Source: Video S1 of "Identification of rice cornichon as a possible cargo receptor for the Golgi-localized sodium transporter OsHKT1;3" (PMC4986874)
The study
The authors look for proteins that interact with the rice sodium transporter OsHKT1;3, and test where the transporter is found in cells and what affects its location and activity, using yeast, Xenopus oocytes and tobacco leaves.

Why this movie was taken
It is part of the work on the subcellular location of OsHKT1;3 in plant cells. Leaves of Nicotiana benthamiana (tobacco) were infiltrated with Agrobacterium so that epidermal cells transiently express OsHKT1;3 fused to a fluorescent protein. The main text calls the fusion OsHKT1;3–EYFP, the video legend OsHKT1;3–GFP. Peels of the leaf epidermis were mounted in water and imaged on a confocal microscope with a 60x oil objective. No drug treatment is mentioned for this movie. There is one greyscale panel; white is taken to be the tagged transporter. No second marker is shown. The file has 200 frames; frame interval, total duration and scale are not given.

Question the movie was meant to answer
How is the tagged transporter distributed in the epidermal cells, and does its position change over time, and if so at what speed?

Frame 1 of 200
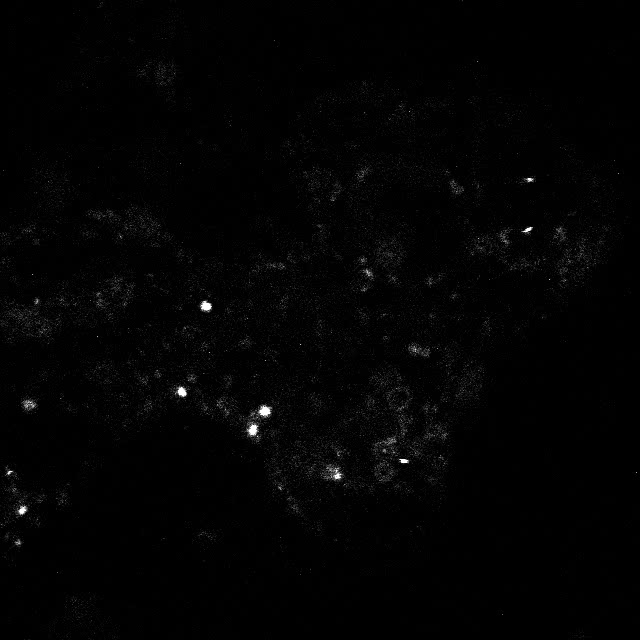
The system is the secretory pathway of a tobacco leaf epidermal cell that has been made to express a rice sodium transporter. HKT1-type transporters have several membrane-spanning segments and typically let Na⁺ cross the membrane that holds them. They are made at the ER, and cargo receptors can help export such proteins to the Golgi, from where they may travel onward. In plant cells the Golgi is split into many separate stacks, which myosins carry along actin through the thin cytoplasm around the vacuole. The movie asks which compartment holds the transporter, and whether and how fast it moves.

At this moment, the cell concentrates OsHKT1;3 in about ten scattered, compact bodies rather than in a continuous plasma-membrane outline. Their number and separation suit Golgi stacks, though post-Golgi or endosomal compartments remain possible without a second marker. Much weaker signal spreads through a lobed area, probably thin cytoplasm with some ER, and forms faint rings, one with a bright dot at its centre. These may outline round organelles, but a compact body lying above or below the focal plane can blur into the same pattern, so they could be more transporter bodies at another depth. The dark surroundings are probably neighbouring cells with little or no expression. Most bodies are round, but a few are drawn out sideways, perhaps because they moved during the scan; one frame cannot establish motion.

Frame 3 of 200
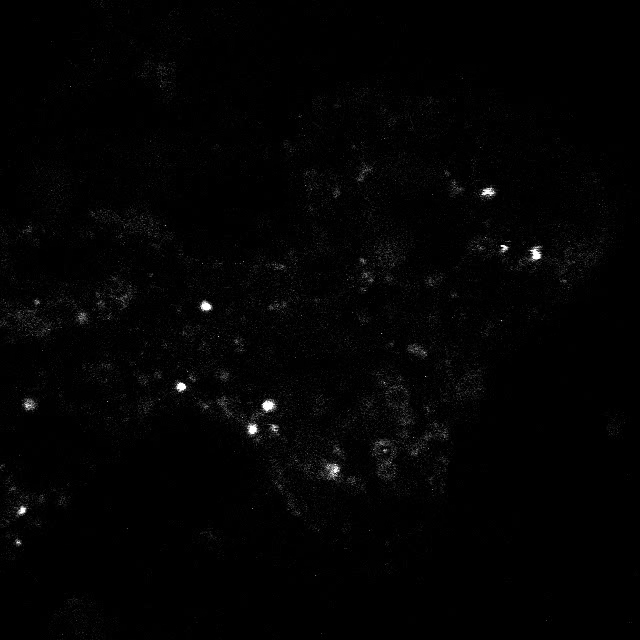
The cell is moving some of its transporter-bearing bodies quickly while holding others almost still, so OsHKT1;3 sits in mobile compartments whose motion is controlled locally. Several bright bodies in the middle of the cell keep their positions over these three frames, and two others creep by less than about their own width. In the lobe at the far end, by contrast, bodies change position so much between frames that I cannot match them one to one. The streak near the faint rings is gone by the next frame, and a ragged new body later lies beside the central pair.

The drawn-out and ragged shapes occur among these fast changers, which supports movement during the scan. Because the neighbouring bodies and much of the faint background stay put, drift of the whole peel is excluded. Probably the moving bodies are engaged by myosin on actin or carried in a local cytoplasmic stream, while the others are paused or tethered, perhaps at the ER. Some may also have crossed the focal plane.

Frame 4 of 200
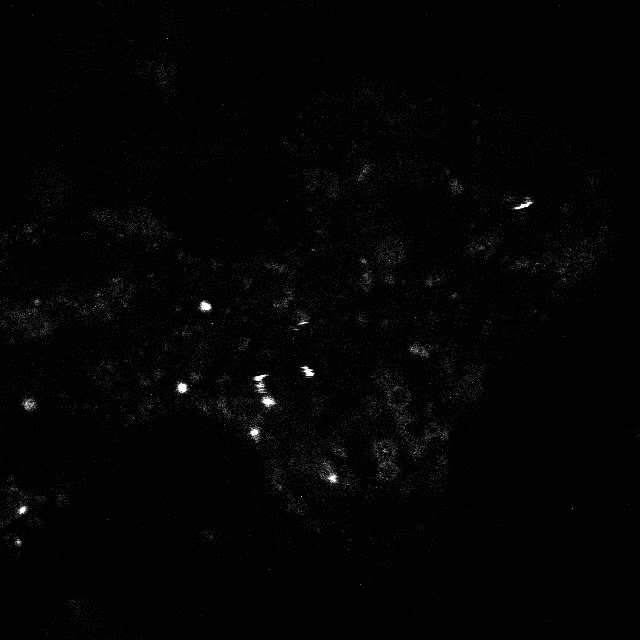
The cell now runs fast and near-stationary transporter bodies side by side in its middle, so rapid transport is not confined to the far lobe, as my last note implied. Three drawn-out or jagged signals appear there, one just beside the upper body of the central pair, while that pair and the body beyond it shift by roughly their own width or less. Others farther along hold their places. In the far lobe, the three earlier bodies are gone and one slanted streak remains.

Such different speeds among close neighbours argue against one broad stream carrying everything. More likely, individual bodies engage myosin and actin while others are paused or tethered, though narrow streams could do the same. This stop-and-go pattern suits Golgi stacks without proving that identity. Because the fast bodies move appreciably within a single scan, I cannot link the new signals to those that vanished, and some may have changed focal plane.

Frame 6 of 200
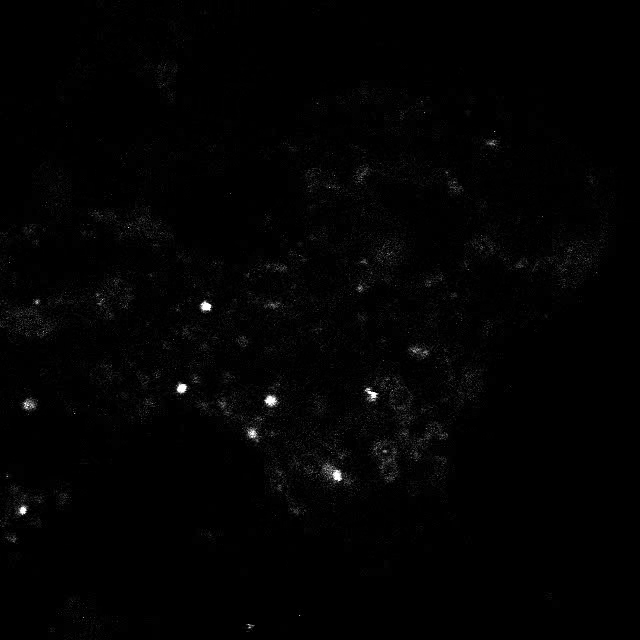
The cell clears most of its fast transporter-bearing bodies from the middle while its slow ones stay, and one body may show a run followed by a pause. A compact body appears near the faint rings in frame 5, several body widths from the jagged one seen in frame 4, and in frame 6 a body still sits almost there. If these are the same body, it ran and then slowed sharply, as a stack might on releasing actin or docking at the ER. The link is only probable, because another mobile body was nearby. My last note's "stop-and-go" was premature, since fast and slow neighbours do not show one body switching.

The ragged body beside the central pair lingers as a slanted streak, then vanishes, while the pair barely moves. It either left or changed depth. Farther along, another body fades and brightens again near the same place, which suggests movement through focus rather than loss of OsHKT1;3.

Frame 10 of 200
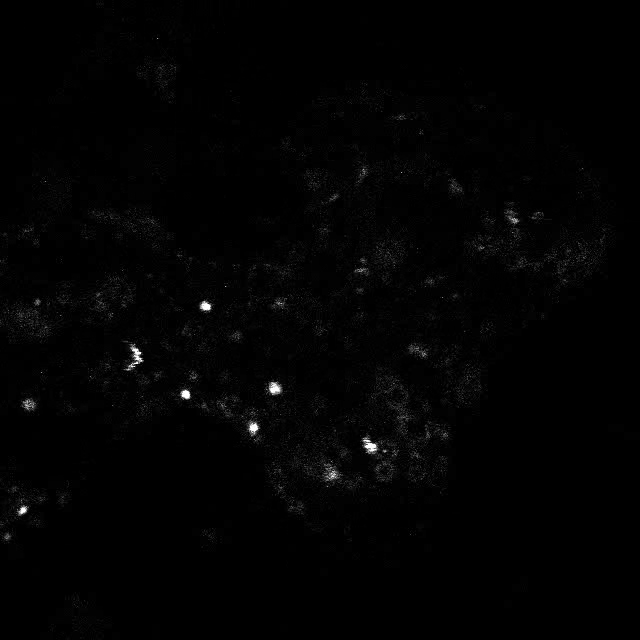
The cell confines several transporter bodies to small territories while others pass through quickly. The body nearest the upper edge of the middle region stays fixed, and two others wobble by about their own width. The upper member of the central pair creeps about one width in a fairly consistent direction, so "near-stationary" covers different behaviours, perhaps anchoring, loose tethering and slow transport.

Lower down, a diffuse patch persists while a bright signal beside it dims, returns elongated, becomes two-lobed, then leaves only the patch. Probably one or more mobile bodies visit a lingering compartment, though movement through focus is possible; fusion or OsHKT1;3 transfer is not shown. A jagged body appears near the rings as the bright signal goes, possibly the same one departing.

The body I suspected of pausing at the rings is gone by frame 7, so stable docking now looks unlikely. Elsewhere a bent, jagged signal appears only in frame 10, probably a body changing course while being scanned.

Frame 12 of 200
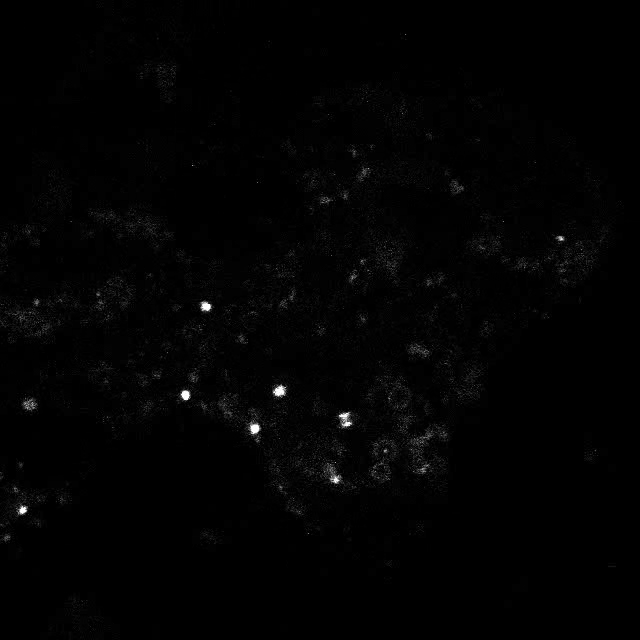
The cell runs one compartment past stationary neighbours, then probably reverses it. The body near the rings shifts slightly toward them in frame 11, and by frame 12 a notched body lies several widths back toward the central pair. The two rings, and a small dot inside one of them, hold their places throughout. Local myosin-driven movement on actin, perhaps with a switch between filaments, would fit better than a stream sweeping up everything nearby. The identity is uncertain, because a flattened body appears in the middle only in frame 11 and could instead be the source.

The upper member of the central pair is not simply wobbling in place. It advances again in frame 11 and drops back by under a width in frame 12, yet it now lies about two of its own widths from where it began, while the body near the upper edge has not moved at all. Slow, jerky transport, or a tether whose attachment point itself creeps, would both fit. Its partner stays within about its own width.

In the diffuse patch, a compact spot sharpens at one edge, perhaps a body coming into focus. The bent signal and the far lobe's two earlier bodies are gone by frame 11, leaving their routes unknown.

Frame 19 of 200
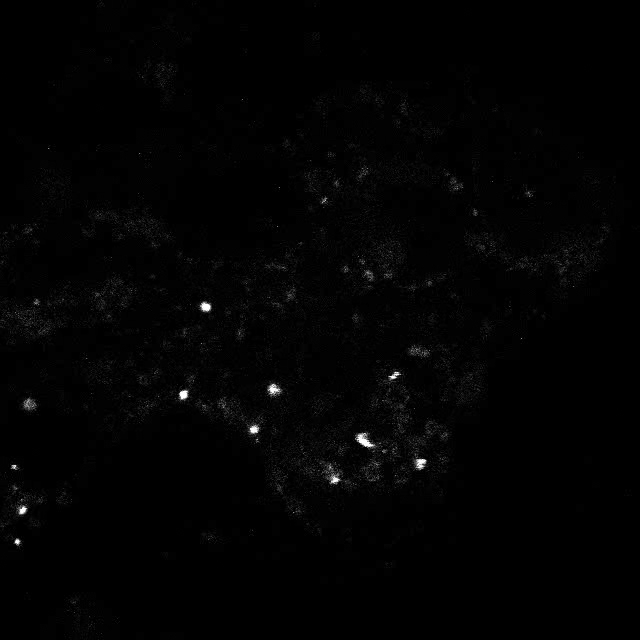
The cell sends several mobile OsHKT1;3 compartments past the rings while its resident bodies barely change place. The notched body shrinks to a thin streak slightly nearer the rings in frame 13, and a faint streak follows farther along. A bright body lies against the rings in frame 15 and another just past them in frame 17. This could be one body travelling toward and past the rings, but dimming and gaps break the track. By frame 19 three mobile bodies occupy this area at once, one of them bent, so traffic is shared among several compartments. Repeated passages suggest a lasting actin route or narrow stream, though neither is labelled.

The upper member of the central pair wanders without net progress, and its partner stays put, supporting tethering. The spot beside the diffuse patch blurs and sharpens at nearly the same place, so a resident body moving through focus now seems likelier than the repeated visitors I proposed earlier.

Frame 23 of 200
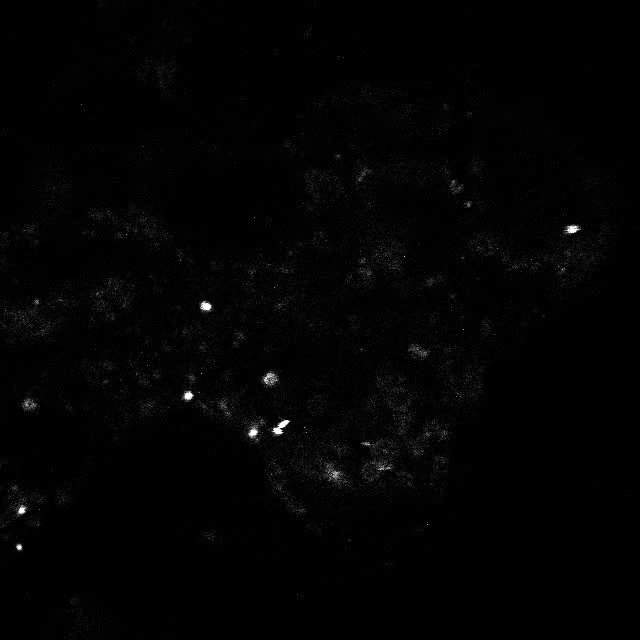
The cell's fast OsHKT1;3 traffic through the middle is intermittent: three mobile bodies become two displaced streaks in frame 20, none in frame 21, only a faint spot by the upper central body in frame 22, and in frame 23 a two-lobed signal beside the central pair with thin streaks near the rings. Even the closest match between frames 19 and 20 requires a step of about two or more body widths, whereas the resident bodies stay or wobble. Such gaps suggest sparse compartments engaging actin tracks at different times, though a narrow stream with occasional cargo or departures from focus could look the same.

In the far lobe, a body appears in frame 22 and probably moves only about its own length by frame 23, so mobile bodies may also slow down. The two-lobed signal could be one body moving during its scan or two close together; it does not show division.

The upper central body shifts by about a width and becomes broader and dimmer, most simply by moving in depth while still tethered. The spot beside the patch again alternates between sharp and diffuse, supporting a resident body crossing focus.

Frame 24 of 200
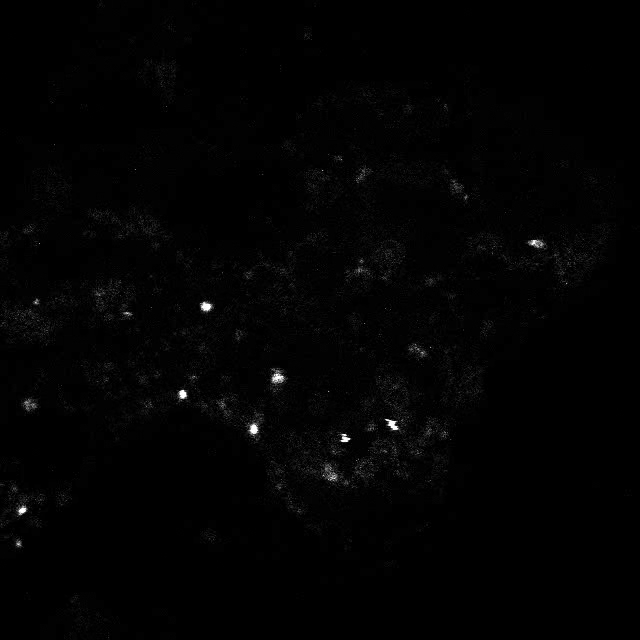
The cell restarts fast OsHKT1;3 traffic along the route toward the rings. The two-lobed signal beside the central pair is gone, and two separate jagged bodies now lie roughly four and seven body widths farther on, the leading one close to the rings. The simplest reading is that two compartments were travelling close together and one outran the other, as might happen if myosin engages each stack separately. However, a faint streak already present near the rings in frame 23 could have been one of them coming into focus, so a two-body origin is not settled.

The far-lobe body moves about two of its own lengths toward the middle region, after the shorter step I described, so it has probably sped up. Resident bodies shift by no more than about half a width. The upper central body regains a brighter core, consistent with tethered movement through focus rather than loss of transporter.

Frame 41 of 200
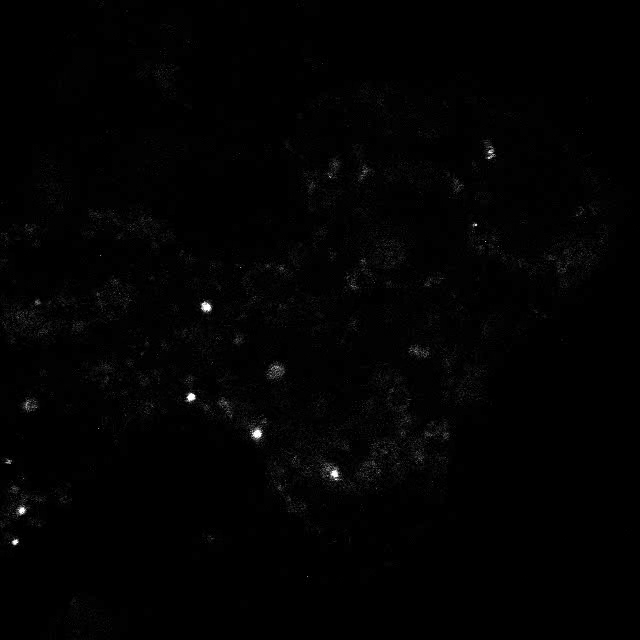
The cell appears to capture its slowly creeping OsHKT1;3 compartment while fast ones still cross in brief, scattered bursts. The upper central body, after lingering, moves on by more than its own width between frames 25 and 30. It then stops almost dead: its usual step falls from about half a width per frame to less than a tenth by frame 34. Docking at a fixed site, perhaps on the ER, would explain the sudden loss of wobble.

As it settles it becomes broad and dim, with a darker centre in frames 30 and 33, while its neighbours remain bright, so bleaching alone does not explain the change. Its hollow look now resembles the faint rings farther along, which suggests that it moved out of the focal plane as it settled; a Golgi stack turning face-on is a less economical alternative.

The two bodies heading for the rings are gone by frame 27. Single mobile bodies then appear beyond the central pair, near the fixed body and beside the rings, leaving none in the middle by frame 41. The far lobe also empties in frames 35 and 38 before two signals return. Sparse compartments engaging actin separately would explain this, but their paths are too broken to link.

The body beyond the lower central one steps back, then forward, ending less than about a width away, as loose tethering predicts. The patch's spot fades and sharpens again in place.

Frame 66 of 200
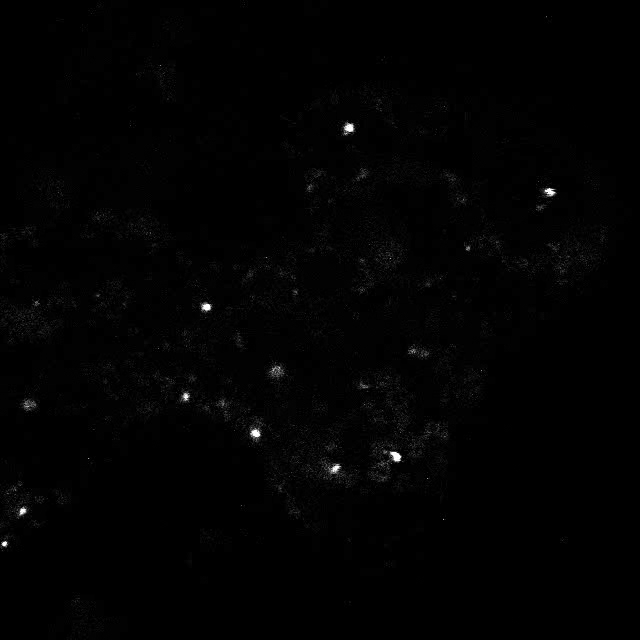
The cell keeps its long-lived division between resident and travelling OsHKT1;3 compartments, and now also carries a slow wanderer. From about frame 45 a compact body stays in the outer part of the lobed area, between the middle and the far lobe, and shifts by up to one or two of its own widths from frame to frame while roaming over about four widths. It fades out around frame 58, returns by 61 and is bright again by 66. It neither runs like the fast bodies nor holds still like the fixed one, so weak or repeated engagement with actin, or free wiggling on a long tether, would fit better than firm anchoring; its fading suggests movement through focus.

In the middle, bursts continue: several jagged bodies in frame 45, one compact body in 49, streaks in 53 and 62, and a bent body beside the rings in 66. Their scattered positions suggest several actin routes rather than one, although the gaps prevent linking them.

The fixed body and the lower central body barely shift. The body beyond that pair dims by frame 45 and stays dimmer, while its neighbours remain bright. The upper central body stays broad and dim but hardly moves, consistent with an anchored compartment out of focus.

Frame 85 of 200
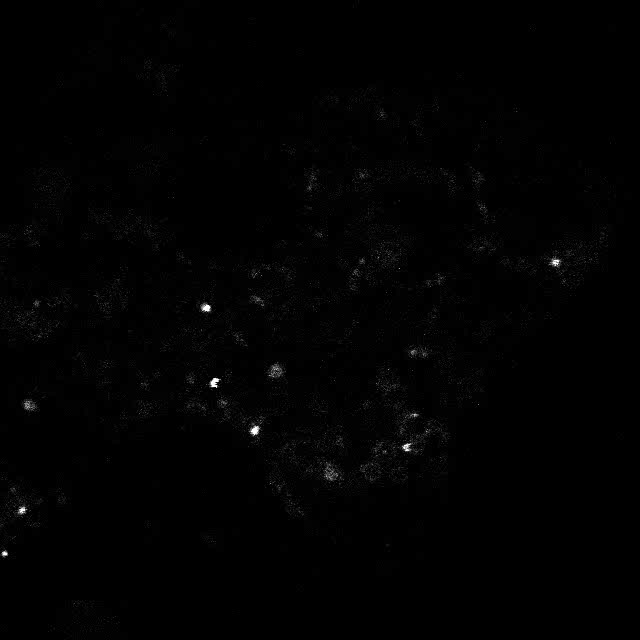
The cell may now be releasing a compartment it had held. The body beyond the lower central one, dimmer since about frame 45, still sits in its usual place in frame 83. It shrinks to a weak remnant in 84 and is missing in 85, when a brighter jagged body lies two to three widths away. So quick a loss, beside a lower central body that stays bright, suits detachment into actin-based traffic. Equally, it may have dropped out of focus while another body passed; one had already touched its side in frame 80 and gone on without taking it along.

A mobile body appears beside the central pair in frame 79, but that area is empty in 80 and 81, so the compact body found two widths away in 82 is probably another compartment rather than the same one slowing. Traffic near the rings stops in frames 79 and 82, then resumes.

In the outer part of the lobed area, the slow wanderer moves on by about a width or two after frame 66, fades, and is gone from 72 onward. Near the cut-off edge of the view, a small body creeps about its own width in a mostly consistent direction while its neighbour stays put, suggesting slow transport or a loose tether. The fixed body, the lower central body and the dim upper one hold their places.

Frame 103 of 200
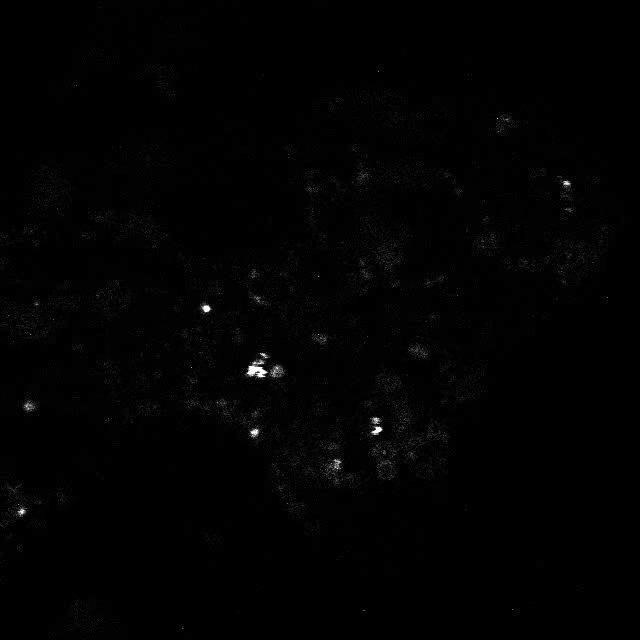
The cell sends OsHKT1;3 compartments very close past its anchored ones without dragging them along. A jagged body lies about two widths from the fixed body in frame 88, and one sits right beside the dim upper central body in 97. By 103 a bright, multi-lobed signal presses against that body's other side, yet neither resident moves. This strengthens the case for individual actin attachment over a stream, although residents tethered firmly enough could resist flow. The multi-lobed signal is probably several bodies meeting, or one moving during its scan; fusion is not shown.

Traffic near the rings surges in frame 94 with several bodies, then continues with one or two. The far lobe stays intermittent.

A small, dim body sits within about a width of the vacated place in frame 86 and is gone by 87, and after that only transient visitors appear there. So the resident did leave its site or its depth, but its brief return weakens the link to the jagged body seen in frame 85. The creeping body at the cut-off edge disappears by frame 100, probably having left the view.

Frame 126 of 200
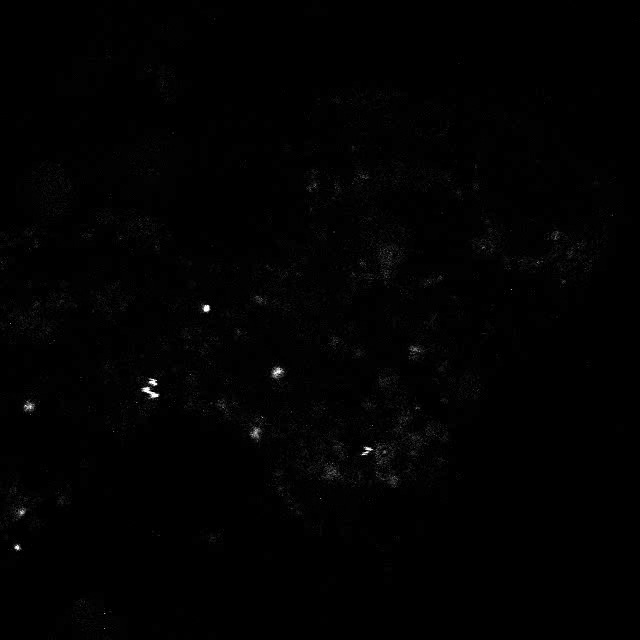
The focal plane now seems to shift slowly through the cell, bringing some held OsHKT1;3 bodies into focus and losing others. The upper central body, broad and dim since about frame 30, regains a brighter core by frame 126 without leaving its place. A second resident near the cut-off edge brightens too, and the ring with the central dot tightens around its dot. Meanwhile the lower central body, the patch's spot and another resident at the cut-off edge soften in place. Bodies anchored at different depths would change in just these opposite ways if the peel and the plane moved apart, so independent movement of each body is unnecessary. The tightening ring is probably a blurred image of one more transporter body. The fixed body stays sharp but has lost about half its total signal since the start, so some bleaching is likely as well.

The multi-lobed signal beside the upper central body has largely dispersed by frame 104, and that body is no brighter then, so the encounter was probably a close pass rather than fusion.

Fast traffic continues through the middle, with only momentary gaps such as frames 114 and 122. One mobile body lies right beside the upper central body in 119 and another in 120, and frame 126 has a zigzag signal between the fixed body and the cut-off edge and a streak beside the rings. The far lobe is active as well between 113 and 121. Near the cut-off edge, a compact body appears in 120 and creeps less than a width by 126, perhaps newly paused.

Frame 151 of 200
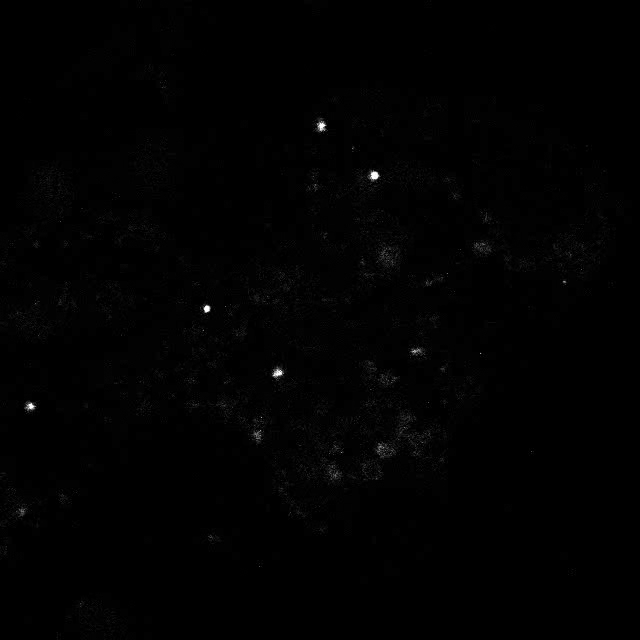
The cell brings one OsHKT1;3 compartment to rest in the outer part of the lobed area, between the middle and the far lobe. A compact body appears there at full brightness in frame 138, covers about its own width over the next two or three frames, and then shifts by only about a tenth of its width per frame through 151. Its sudden brightness and short final approach distinguish an arrival from a resident slowly coming into focus. This is the clearest arrest so far, as expected if a stack leaves actin and becomes tethered, perhaps at the ER. Only a faint streak is seen at the spot in 137, so its earlier route is unknown.

A second body appears about three widths away in 147 and moves off by one or two widths per frame through 149–151, while its neighbour stays anchored.

The middle stays busy at first, with at least three mobile bodies in frame 131, then quietens from about 138 apart from a brief passage in 145 and 146. Resident bodies go on changing focus: the upper central one keeps its brighter core, the lower central one fades further, and the ring with the dot has closed into a small disc by 151, as a body approaching the focal plane should.

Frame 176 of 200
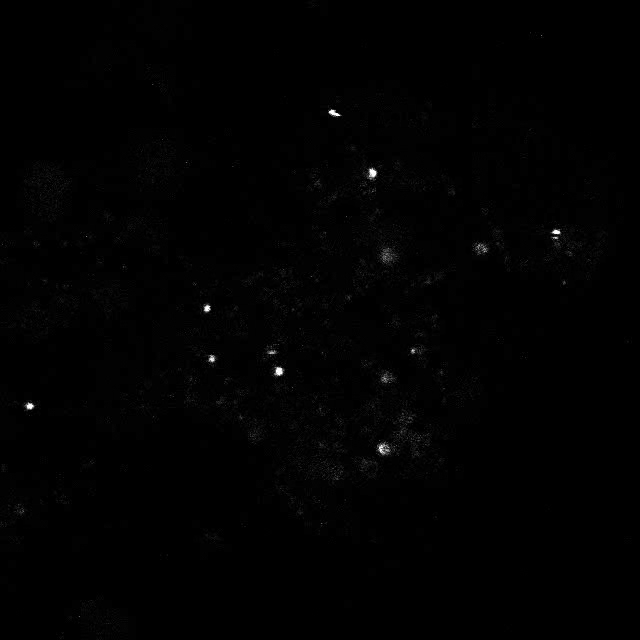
The cell keeps its newly arrested OsHKT1;3 compartment in place while a neighbour roams, so the strength of tethering seems to differ between individual bodies. The body that arrived around frame 138 moves by about a tenth of its width per frame through 176, as still as the long-term residents, which strengthens the case for stable anchoring. Its neighbour wanders by about a width per frame within a patch a few widths across until 159, then shrinks and fades over 160 and 161 and is gone by 162. Such a gradual loss suits departure in depth better than a sudden run. Streaks appear nearby in 172 and 176, but the gap prevents linking them to it.

Beside the rings, a ragged body in 155 and a bright one in 159 are gone by 163. The far lobe is empty in 163 and 168 and carries single bodies in 172, 173 and 175–176, too far apart to join into one track until a slow step between 175 and 176. Traffic near the central residents also resumes.

Where the ring with the central dot used to be, a bright compact body now stands, so that ring was very probably a transporter body out of focus. The lower central body has nearly faded over the same frames, which again fits slow relative movement of the focal plane. The fixed body keeps a bright core but goes on losing total signal, so some bleaching is likely too.

